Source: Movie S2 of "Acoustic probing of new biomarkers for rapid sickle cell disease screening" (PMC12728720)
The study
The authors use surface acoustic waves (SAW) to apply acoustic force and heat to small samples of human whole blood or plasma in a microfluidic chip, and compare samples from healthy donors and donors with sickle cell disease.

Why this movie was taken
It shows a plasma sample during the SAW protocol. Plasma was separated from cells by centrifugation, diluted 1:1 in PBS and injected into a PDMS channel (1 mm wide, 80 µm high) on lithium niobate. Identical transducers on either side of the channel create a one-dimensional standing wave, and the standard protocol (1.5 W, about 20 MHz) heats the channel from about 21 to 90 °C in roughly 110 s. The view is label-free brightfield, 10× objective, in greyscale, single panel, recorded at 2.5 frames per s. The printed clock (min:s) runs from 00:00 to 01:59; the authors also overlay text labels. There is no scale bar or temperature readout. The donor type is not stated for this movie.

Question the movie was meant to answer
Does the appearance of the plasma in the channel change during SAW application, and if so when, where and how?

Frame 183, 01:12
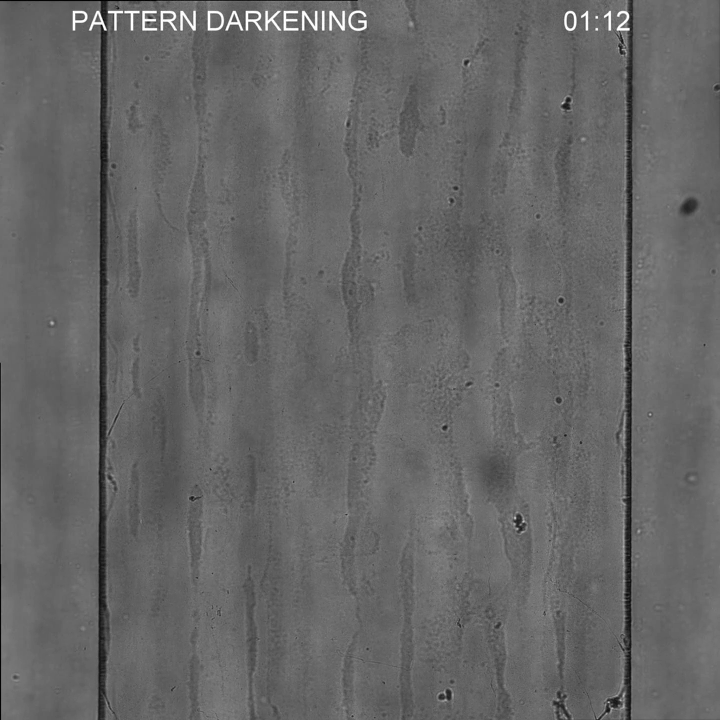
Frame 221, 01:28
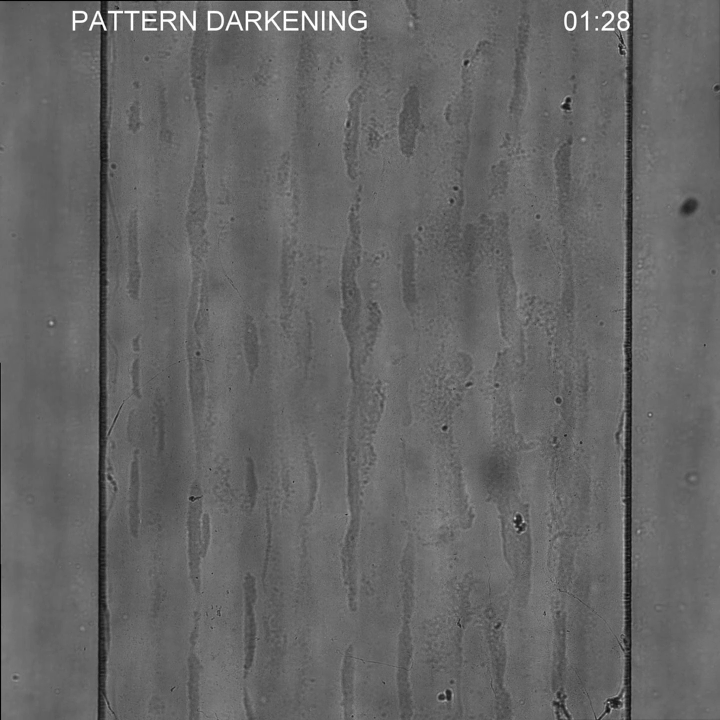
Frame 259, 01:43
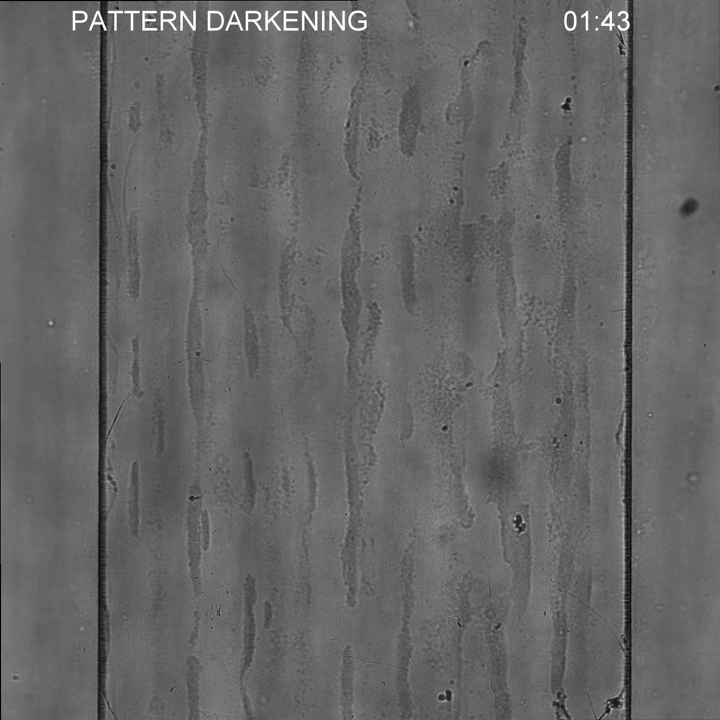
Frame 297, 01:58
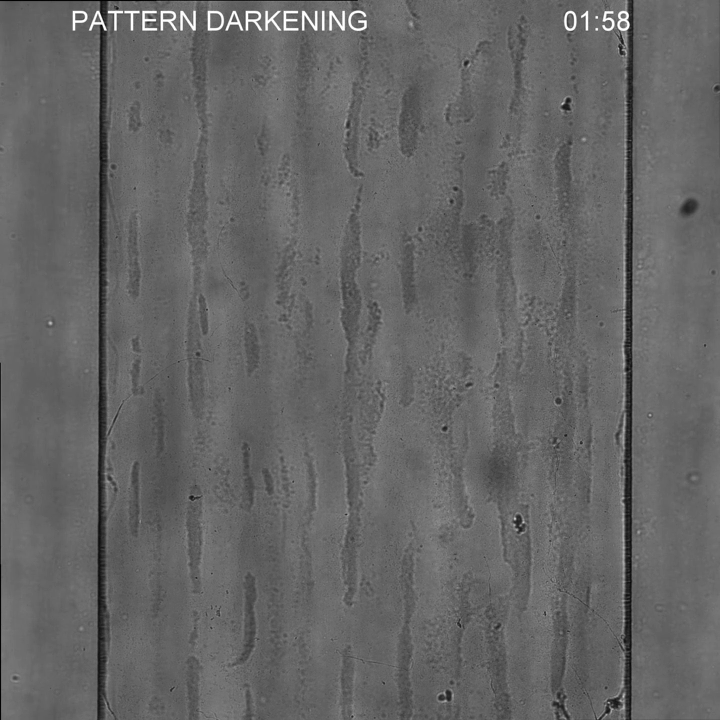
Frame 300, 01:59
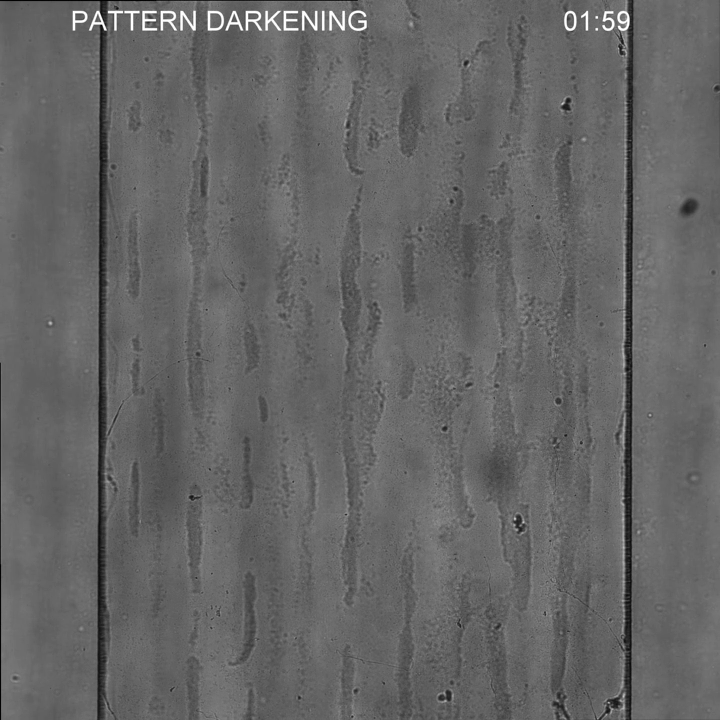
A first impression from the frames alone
A sudden late flow slides a few dense bodies along the channel while neighbouring bands hold. Seen: from about 01:57 two compact bodies move along the channel in the same direction, by a few hundred µm and in bursts. They keep their shape and almost the same crosswise position. Large bands beside them stay put, and one body passes over a band edge without displacing it. Inference: coagulated protein exists in two mechanical states, surface-anchored bands and free solid bodies in fluid gaps. Bands probably do not fill the 80 µm height. The flow cause is unknown: SAW switch-off, thermal contraction, a bubble or an inlet pressure change. The straight paths could mean a field still confining them sideways, or simply laminar flow.

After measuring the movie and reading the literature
Late flow pulse separates loose from attached clots
In the last three seconds of one heated-plasma movie a sudden flow carried away 3 of 47 outlined lumps of clotted protein, along with fine particles, while 41 of the 47 stayed put within about 2 micrometres.

Heated plasma in this channel coagulates into bands along the acoustic nodes. In the last eight frames the movie gives an accidental test of what is held. Between frames 292 and 293 two compact bodies jump towards the top of the image by about 95 and 86 px (about 180 and 165 µm), glide on at roughly 120 and 47 µm/s, and surge again at frame 300, having gone about 630 and 380 µm. Fine specks, nearly absent before, appear at 10-18 per frame; the three linked by eye go the same way.

Of 47 segmented objects, 3 travelled, 41 held within 1 px, 2 flexed by 2-3 px and 1 at the image edge is unclear (two of the three travellers were missed by that tracker and come). So the first reader's "bands stay put" is mostly right, but yielding is graded, and a free tip bends and stays bent. The bodies also have a history: each condensed beside a band between about frames 195 and 235, darkened, and crept before release. One body ends over a fixed band, the overlap is darker, and the band beside it hardly moves. This suggests that this one band does not fill the height. It does not show to which surface, if any, the band is attached.

The cause is untested. There is no record of temperature, power or pressure, and the inlets are out of view. Release comes 108 s after SAW-on, near the planned switch-off at 110 s. Turning SAW on shifted the PDMS by 0.2 px; at the event it moved 0.004 px or less, but the walls deviated by 0.03-0.04 px and brightness fell by about 0.02, both above noise, and the PDMS control failed in Movie S1. Switch-off is therefore disfavoured, not excluded. A vapour bubble or evaporation is more likely: the authors report both on heating to 100 °C, and PMC11427668 shows bubbles expelling liquid from another hot PDMS chip.

The paper does not report the event. Its Fig. 3A 90 °C panel appears to be this recording before release, and the parts read mention only darkening. There was no such event in the one other movie, which ends earlier and is a weak control. A flow that washes out loose clots and leaves held ones is ordinary physics. What is new is a single, small example, so interest is low.

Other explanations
1) SAW switched off, releasing bodies: about 25%. FOR: SAW-on disturbance starts at frame 23, so release is 108 s later, near the stated 110 s; Fig. 3A's 90 °C panel shows the state before release. At the event left and right wall x deviate 0.036 and 0.026 px (pre-event rms 0.005 and 0.002; null -0.007 and -0.004), and PDMS brightness by -0.019 and -0.016 (rms 0.003 and 0.002; null +0.010 and -0.003): small but above noise. AGAINST: SAW-on moved the same PDMS 0.20-0.22 px in x and brightness by -0.09 to -0.32; at the event PDMS x moved 0.004 px or less. The PDMS control failed in S1 (0.03 px or less), so compression may hide shifts. The second surge at frame 300 and the need for a flow also speak against it as a full account.
2) Handling of inlet or thermocouple: about 15%; cannot be tested.
3) Thermal contraction alone: under 5%; a few nL/s by estimate against about 36 nL/s in the first step.
4) Missing frames exaggerating the two surges: about 15%. A's first step equals about 4 later frames but B's about 8, and wall drift shows no matching jump. The bent tip and new specks need a flow onset anyway.
5) Debris at another focal level: under 5%; A and B form from coagulum.
6) Codec artefact or stage shift: under 2%.

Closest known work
Nearest opened: PMC11427668 (passages by keyword). Same: a PDMS chip near 95 °C, vapour bubbles expelling liquid. Different: PCR dye, no protein, no acoustics. Left as new: only that such a flow, if that is the cause, sorts SAW-made coagulum into carried and held objects (3 against 41 of 47, one event).
PMC12728720 (source, passages): same experiment and the bubble warning; not the loose bodies or flow.
PMC11735801 (passages): attached soft biofilm with free streamers in flow, occasional detachment; analogous mechanics, different material.
PMC12694094 (passages): heating in SAW PDMS devices; nothing on coagulum in those passages.
PMC10968645 (abstract in search only): vapour pressure causes bubbles in hot PDMS chips.
Other searches gave nothing closer.

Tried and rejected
Stage drift and codec keyframe do not explain frame 293. SAW switch-off: tested with SAW-on as control; disfavoured, not excluded; control failed in S1 PDMS. Left-wall drift slope is too weak a gauge, because it drifted before SAW-on at nearly the same rate. Automatic object count failed on A and B and was corrected from the body tracks. Earlier statement that the walls do not move was too strong: they deviate up to 0.04 px. First drift script failed, rerun as a check.

